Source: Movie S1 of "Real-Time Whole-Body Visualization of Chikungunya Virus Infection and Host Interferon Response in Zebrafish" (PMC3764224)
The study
The authors inject chikungunya virus (CHIKV) into the bloodstream of zebrafish larvae about 3 days old, follow infected cells in the living animal, and study the host interferon response.

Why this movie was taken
It is part of the basic description of infection over time. One anaesthetised larva in agarose, injected with CHIKV-GFP, is filmed from the side with some dorsal tilt (anterior left, dorsal up). Grey is transmitted light; green is wide-field GFP made from the viral genome, so it reports cells expressing viral genes. The fish line is not stated. Labels in the first frame name both eyes, left ear, brain, gills, heart, liver and yolk. Added arrows: green, liver cells; yellow, head mesenchyme or gill cells; magenta, other cells; red, an event in a liver cell. Only cells in the focal plane are marked. 10× objective; printed clock 9 h 00 to 24 h 45 post-infection, about 15 min per time point (from the on-screen round counter). No readable scale bar.

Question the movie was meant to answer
Where and when does GFP signal change in the larva, and what happens to individual GFP-positive cells?

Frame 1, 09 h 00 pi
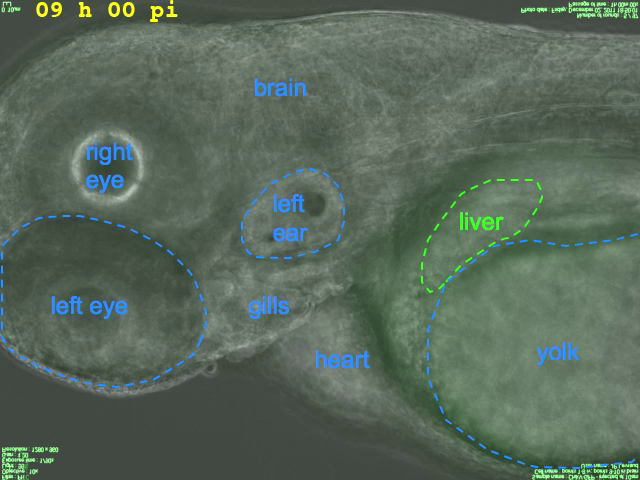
This zebrafish larva, about 3 days old when injected, is a whole host with a working circulation. The heart drives blood through the gill arches to the head and body, including the young liver beside the yolk, so virus placed in the bloodstream can reach many tissues within minutes. Chikungunya virus is a positive-strand RNA alphavirus: in cells studied elsewhere it enters by endocytosis, its genome is translated directly, and the replication enzymes then copy it in the cytoplasm. Because GFP is encoded in that genome, a bright cell is one expressing viral genes; virus that has merely bound or entered stays invisible. Infected cells can release new virus and die, while sensing of viral RNA can induce interferon, which makes cells resistant. The movie tests which tissues light up, when, and whether individual positive cells persist or die; interferon itself is not reported here.

At 9 h, no discrete GFP-positive cell stands out in the liver or gills. The only candidate is a very faint speck at the front edge of the head beside the left eye, which may be a first cell beginning viral expression. The diffuse signal over the yolk and its surroundings has no cellular outline and is probably largely autofluorescence, which zebrafish yolk is known to give (PMC5536907), and out-of-focus light. Infection may already be under way elsewhere, with viral expression still below detection or outside the focal plane. The anatomy appears intact, with no obvious tissue damage.

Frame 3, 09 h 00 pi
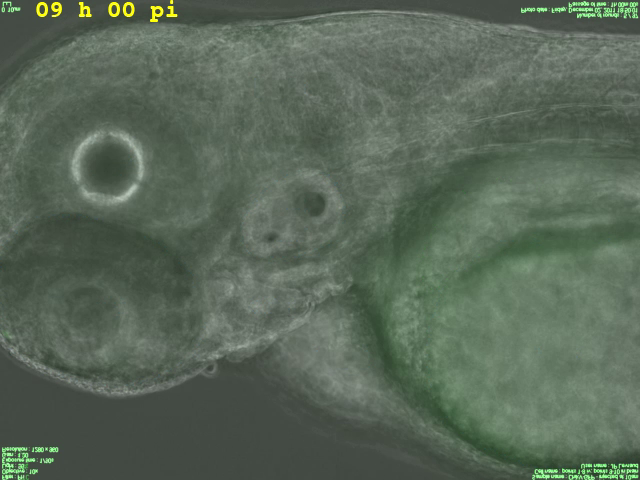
The infection has not visibly progressed: the clock still reads 9 h 00, and only the anatomical labels have gone. With the liver, gills and ear now unobscured, no discrete cell there stands out as GFP-positive. At the front edge of the head beside the left eye the faint, slightly elongated speck is clearer without the eye outline, and is the one plausible early infected cell. The diffuse signal around the yolk follows the yolk margin and overlying tissue rather than cell outlines, which still fits autofluorescence and out-of-focus light better than infected cells. The speckled texture at the front of the yolk, beside the liver, is too indistinct to call infection.

This gives a baseline: a cell that later becomes brighter than this background has probably accumulated GFP as the viral genome is copied and expressed. Both eyes lack the dark pigment normally present at this age, probably because melanin was blocked chemically or genetically, so pigment is unlikely to hide GFP in the head. Weak expression, or infected cells outside the focal plane, could still be missed.

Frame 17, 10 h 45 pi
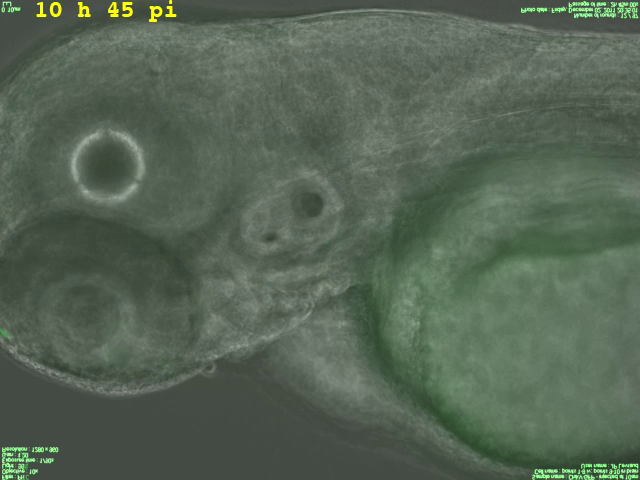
One cell, or a tight cluster, at the front edge of the head beside the left eye is now clearly expressing viral genes. Its GFP, already faintly detectable at 9 h 00 and first marked at 9 h 15, rises nearly threefold above its surroundings by 10 h 45. The cell sits at the edge of view and the head drifts slightly outward, so the gain is not caused by the cell moving into view.

A steady rise over about 1.5 h fits GFP accumulating as new viral RNA is copied and translated, because the protein is stable and sums ongoing synthesis; slight refocusing could add to it. Signal this early, at about 9 h, suggests a cell infected from the inoculum: in larvae injected with the related Sindbis virus the first positive cells appear at about 8 h (PMC5536907). The magenta arrow leaves its type unassigned.

A very weak haze is also beginning along the ventral edge of the left eye, too blurred to assign to a cell. No discrete liver or gill cell is yet positive, and changes in yolk texture are probably focus drift. Viral expression is therefore becoming detectable at different times in different cells, with no visible death yet.

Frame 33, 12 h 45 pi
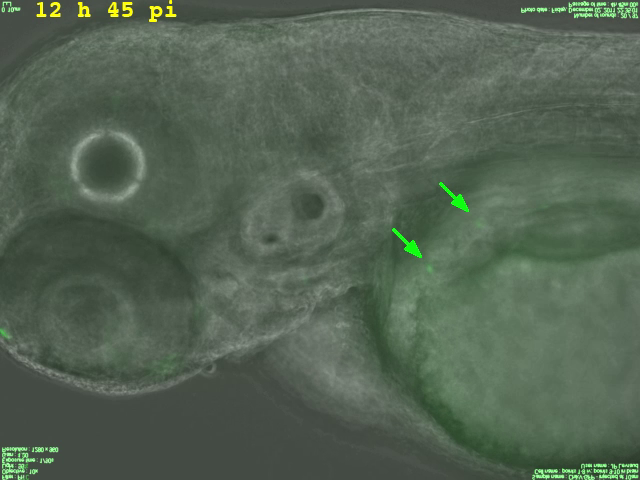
The liver has now joined the infection: two separate liver cells are expressing viral genes strongly enough to detect. The one nearer the front of the yolk emerges as a faint GFP spot at about 12 h 00 to 12 h 15 and is sharper by 12 h 45, when a weaker second spot appears farther back and dorsally. A faint streak behind the liver, above the yolk, is just detectable at the same time. The weak signals make the onset times approximate.

The gap between the two liver cells fits independent seeding by blood-borne virus better than spread between neighbours, though unseen infected cells could link them. They light up at least 3 h after the head cell, so they may have been infected later, perhaps by progeny virus, or may simply have built up GFP more slowly.

The head cell brightens further until about 12 h 30 and stays bright, so it has tolerated viral expression for at least 3.5 h. Hazy signal along the ventral edge of the left eye has roughly doubled since about 11 h, and weaker patches begin to show elsewhere around the eyes, possibly from infected cells out of focus. No positive cell has visibly died.

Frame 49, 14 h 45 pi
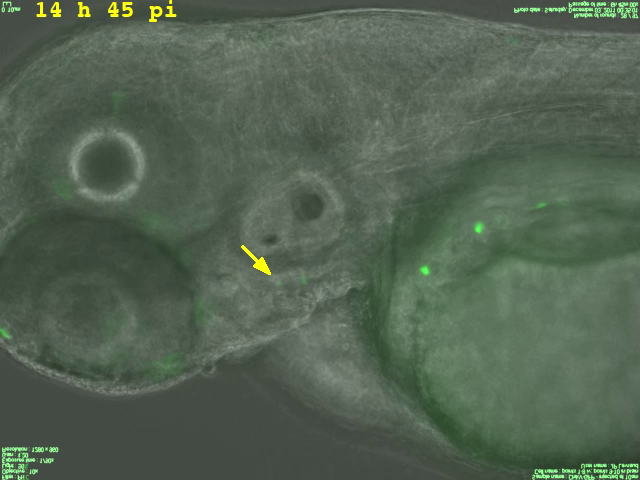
The two infected liver cells are now making viral products in quantity. Both brighten over 2 h while staying in place, and the weaker dorsal one catches up with the first. A gain this large, while the surrounding yolk signal hardly changes, fits GFP accumulating from amplified viral RNA better than refocusing alone. More liver tissue is just becoming positive: from about 14 h a dim haze forms between the two cells, and by 14 h 30 to 14 h 45 a faint rounded patch lies just behind the dorsal one. Both probably come from infected cells out of focus. They follow the first liver cells by only about 2 h, much less than the time the injected virus took to give visible GFP, so these cells were probably infected before their neighbours became bright.

Infection is also appearing in other tissues. The faint streak behind the liver, above the yolk, brightens into a thin, elongated cell or pair of cells; its flattened shape suggests a lining, vessel-wall or connective-tissue cell, but its type is unassigned. Below the ear, a faint gill or head mesenchyme cell is marked by 13 h 45, and a second, just in front, by 14 h 45. Blurred patches around both eyes also strengthen. These scattered sites still favour blood-borne seeding. The first head cell persists, about 5.5 h after it was marked, and no death is visible.

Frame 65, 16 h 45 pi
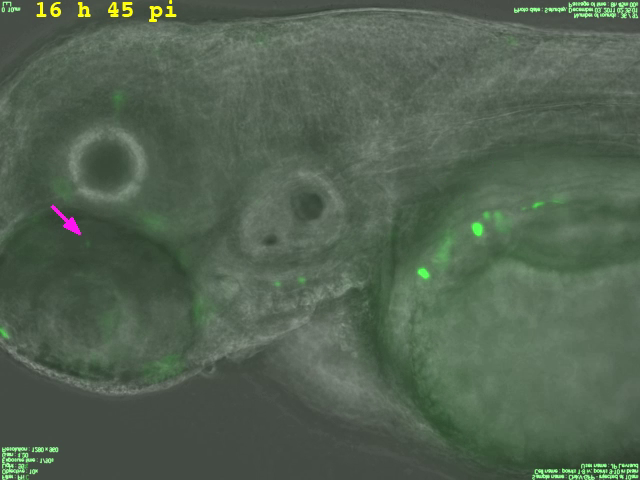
The liver infection is changing from two isolated cells to a cluster, as more cells reach detectable viral expression. Two new liver cells just behind the dorsal first cell become distinct by about 15 h 45 and are stronger by 16 h 45, above the dim rounded patch that was already faintly visible there. The hazy patch between the two original cells builds steadily, probably infected liver tissue out of focus.

The distinct new cells light up about 3 h after the nearby dorsal cell. Their closeness makes local spread possible, but the injected virus itself needed about 9 to 12 h to give visible GFP. The new cells were therefore probably infected well before 12 h 45, either by separate blood-borne seeding or by virus released before the first cells became visible. Both original cells have now reached the top of the display range, so further GFP build-up shows mainly as a growing bright area, which need not mean swelling. The dorsal one begins to taper at its lower end by 16 h 45.

Behind the liver, another thin positive cell or process joins the elongated line. The two gill or head mesenchyme cells brighten, blurred patches at the eye margins strengthen, and a very faint spot is marked over the left eye from 16 h 00, so seeding elsewhere is still surfacing. No positive cell visibly dies.

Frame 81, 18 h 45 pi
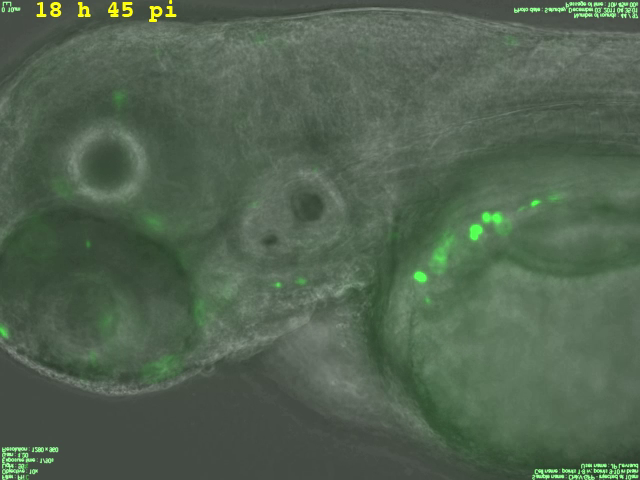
The liver infection is intensifying, as several cells move from faint to strong viral expression. The two cells just behind the dorsal original brighten over 2 h until they rival it, showing that they too are amplifying virus. The dim rounded cell beneath them gains a clearer outline, and the haze between the original pair now resolves partly into rounded patches, supporting the idea of infected liver tissue out of focus. Another liver cell, ventral to the front original, is just visible by 17 h 45 and clearer by 18 h 45. It lights up more than 5 h after the front original, so local spread is more plausible here than for the earlier neighbours, though delayed expression after separate seeding remains possible.

The dorsal original changes shape gradually: its tapered lower end broadens from about 17 h and forms a distinct second lobe by 18 h 45. This could be a newly positive neighbour overlapping it, or the cell itself blebbing or rounding as infection damages it; its GFP remains strong, so death is not established. In the head, the spot over the left eye becomes distinct and a blurred glow within the eye region strengthens, probably from infected cells out of focus. The first head cell persists 9.5 h after it was marked.

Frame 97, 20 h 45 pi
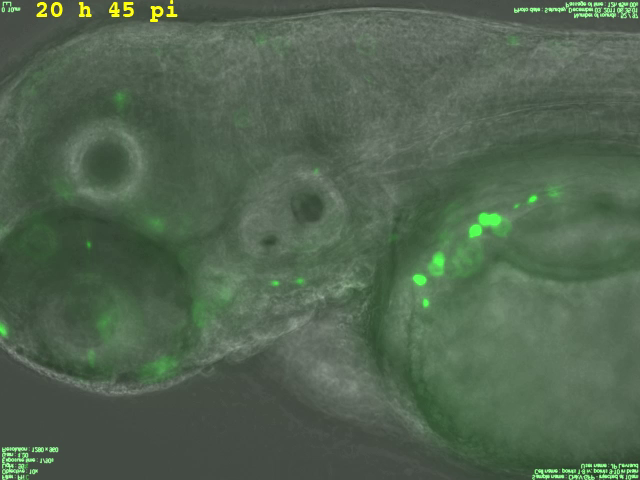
Infection is extending through the liver, and several infected cells are amplifying viral products further. The ventral cell goes from dim to a compact, strong spot. The haze between the original pair now holds a distinct bright cell with a dimmer one beneath it, while the blurred streak running dorsally from it fades after about 19 h 30; an elongated infected cell may have rounded up, or tissue may have moved out of focus. A broader, weakly positive patch emerges alongside from about 19 h, next to the yolk, and strengthens steadily to 20 h 45. The surrounding tissue keeps the same texture and position, so more liver tissue beginning viral expression explains this better than a change of focus. The two cells behind the dorsal original now appear joined, probably because brighter signals overlap rather than because they fused.

The dorsal original's second lobe shrinks to a small pointed tip on a single rounded body. A newly infected neighbour should have kept brightening, so that explanation weakens; the cell changing shape, perhaps with a transient bleb, is likelier. Its GFP stays strong, so death is still not established.

Above the ear, a faint head mesenchyme or gill cell, marked from 19 h 15, slowly brightens. The glow within the left-eye region and patches at its margin also grow, so infection in the head is rising too. The first head cell persists 11.5 h after it was marked.

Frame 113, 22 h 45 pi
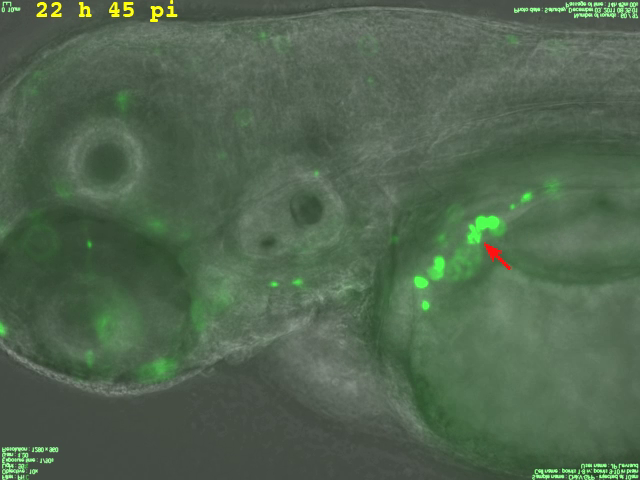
The dorsal original liver cell is breaking apart, the first convincing sign here of an infected cell dying. It is still compact at 21 h 15, turns angular from about 21 h 45, is lumpy and drawn out by 22 h 15, and has split into irregular, still-bright lobes by 22 h 45. Its joined neighbours stay smooth, so a focus shift is an unlikely cause. The breakup fits apoptosis-like blebbing and fragmentation, with GFP still held in membrane-bound pieces, but without a death marker the pathway is unproven; a phagocyte pulling at the cell is also possible. It comes about 10 h after this cell's GFP was first detected, so the cell probably had time to release virus before collapsing.

Other infected cells are not following in step: the front liver original and the first head cell persist, the latter 13.5 h after it was marked. Meanwhile, faint patches dorsal to the liver cluster become clearer, possibly newly expressing cells, though focus could contribute.

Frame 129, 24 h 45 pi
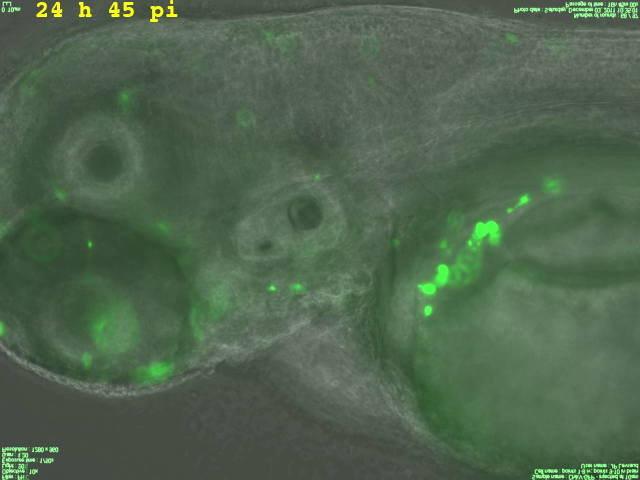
The dying dorsal liver cell finishes disintegrating. Its bright lobes divide into separate small bodies between 23 h 00 and 23 h 15, its bright mass has largely gone by 23 h 45, and only a few specks remain at 24 h 45. Collapse thus took about 2 h from its first angular shape, after roughly 9 h of visible viral expression. Discrete rounded fragments strengthen the case for apoptosis-like death, since simple lysis would probably release GFP diffusely; apoptotic blebs are typical of chikungunya damage in a human liver-derived cell line (PMC3814572). The loss of GFP could reflect phagocyte uptake and digestion, leakage or dispersal; no phagocyte is identifiable here.

The two bright joined cells next to it stay intact. The dimmer rounded cell beneath them, however, loses its smooth outline at 24 h 30 and is narrow and lumpy at 24 h 45, while its neighbours keep theirs. It may be a second cell beginning to break up, but two time points cannot establish that. The front liver original also grows a pointed extension from about 23 h 30 to 23 h 45 that lengthens by 24 h 45. This may be early damage or a stretched process; it has not fragmented.

The weak patch beside the yolk shows clearer bright rims around dim centres, although focus may contribute. Blurred signal within and around the left eye keeps rising. The first head cell is still visible 15.5 h after it was marked, though it is sliding out of view and its brightness can no longer be compared. Cell survival therefore varies widely.

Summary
Chikungunya virus placed in the blood can reach many tissues through the larva's circulation. Inside a cell, viral RNA is translated and copied, so GFP encoded in the genome reports viral gene expression. At 9 h, only a faint speck at the front of the head was detectable; it was clear by 10 h 45. Two separate liver cells and a thin streak behind the liver appeared between about 12 h and 12 h 45, then gill or head mesenchyme cells by 14 h 45. This scatter fits blood-borne seeding. From about 14 h, more positive tissue built up beside the first liver cells, forming a cluster by 20 h 45. The earliest neighbours followed by only 2 to 3 h, so they were probably infected before the first cells became bright; local spread is more plausible for later ones but is not shown. Blurred signal around both eyes also rose throughout. One liver cell became angular at about 21 h 45, split by 22 h 45 and was reduced largely to small fragments by 23 h 45, as in apoptosis-like death. Its bright neighbours persisted to 24 h 45, but a dimmer neighbour lost its smooth outline in the last half hour. The host interferon response may have limited infection, but nothing here reports it.

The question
The movie answers this partly. It shows where and roughly when GFP rises in focal-plane cells: head first (9 h to 10 h 45), then liver (from about 12 h), with the liver cluster growing through 16 h 45 and 20 h 45 while the head signal keeps rising. Individual fates differ. Most marked cells brighten and persist, whereas one liver cell fragments to a few specks between about 21 h 45 and 24 h 45. Another movie of the same study shows liver cells in an infected larva breaking up in the same way, one of them within about 2 h, so this death is not unique. GFP onset is later than infection, so infection times, routes of spread and the order among tissues remain uncertain. Wide-field haze hides other cells, bright cells exceed the display range, and one larva with one well-resolved death gives neither a typical lifespan nor a death rate. The death pathway is also unproven.

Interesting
First, the dying liver cell collapses within about 2 h while the two adjoining bright cells stay intact. Viral load, cell type or antiviral state may set the time of death. The difference in fate is clear; its cause is a guess. Confocal imaging of CHIKV-GFP with a live caspase reporter and an interferon reporter, with and without interferon-receptor knockdown, would test this.

Second, thin positive cells line up behind the liver, above the yolk. Infection might follow a vessel wall or another lining; chikungunya virus does infect brain endothelial cells in zebrafish larvae (PMC5536907). The alignment is moderately secure, the identity is not; endothelial and fibroblast reporter lines would identify them.

Third, weak ring-like signals with dim centres appear beside the yolk late, and faint rings lie over the brain and left eye. The round rings over the brain and eye are probably bright cells out of focus; those packed beside the yolk could instead be cells with GFP confined to a rim of cytoplasm. Confidence is low; confocal stacks with nuclear and membrane markers would decide, and viral RNA staining would confirm infection.

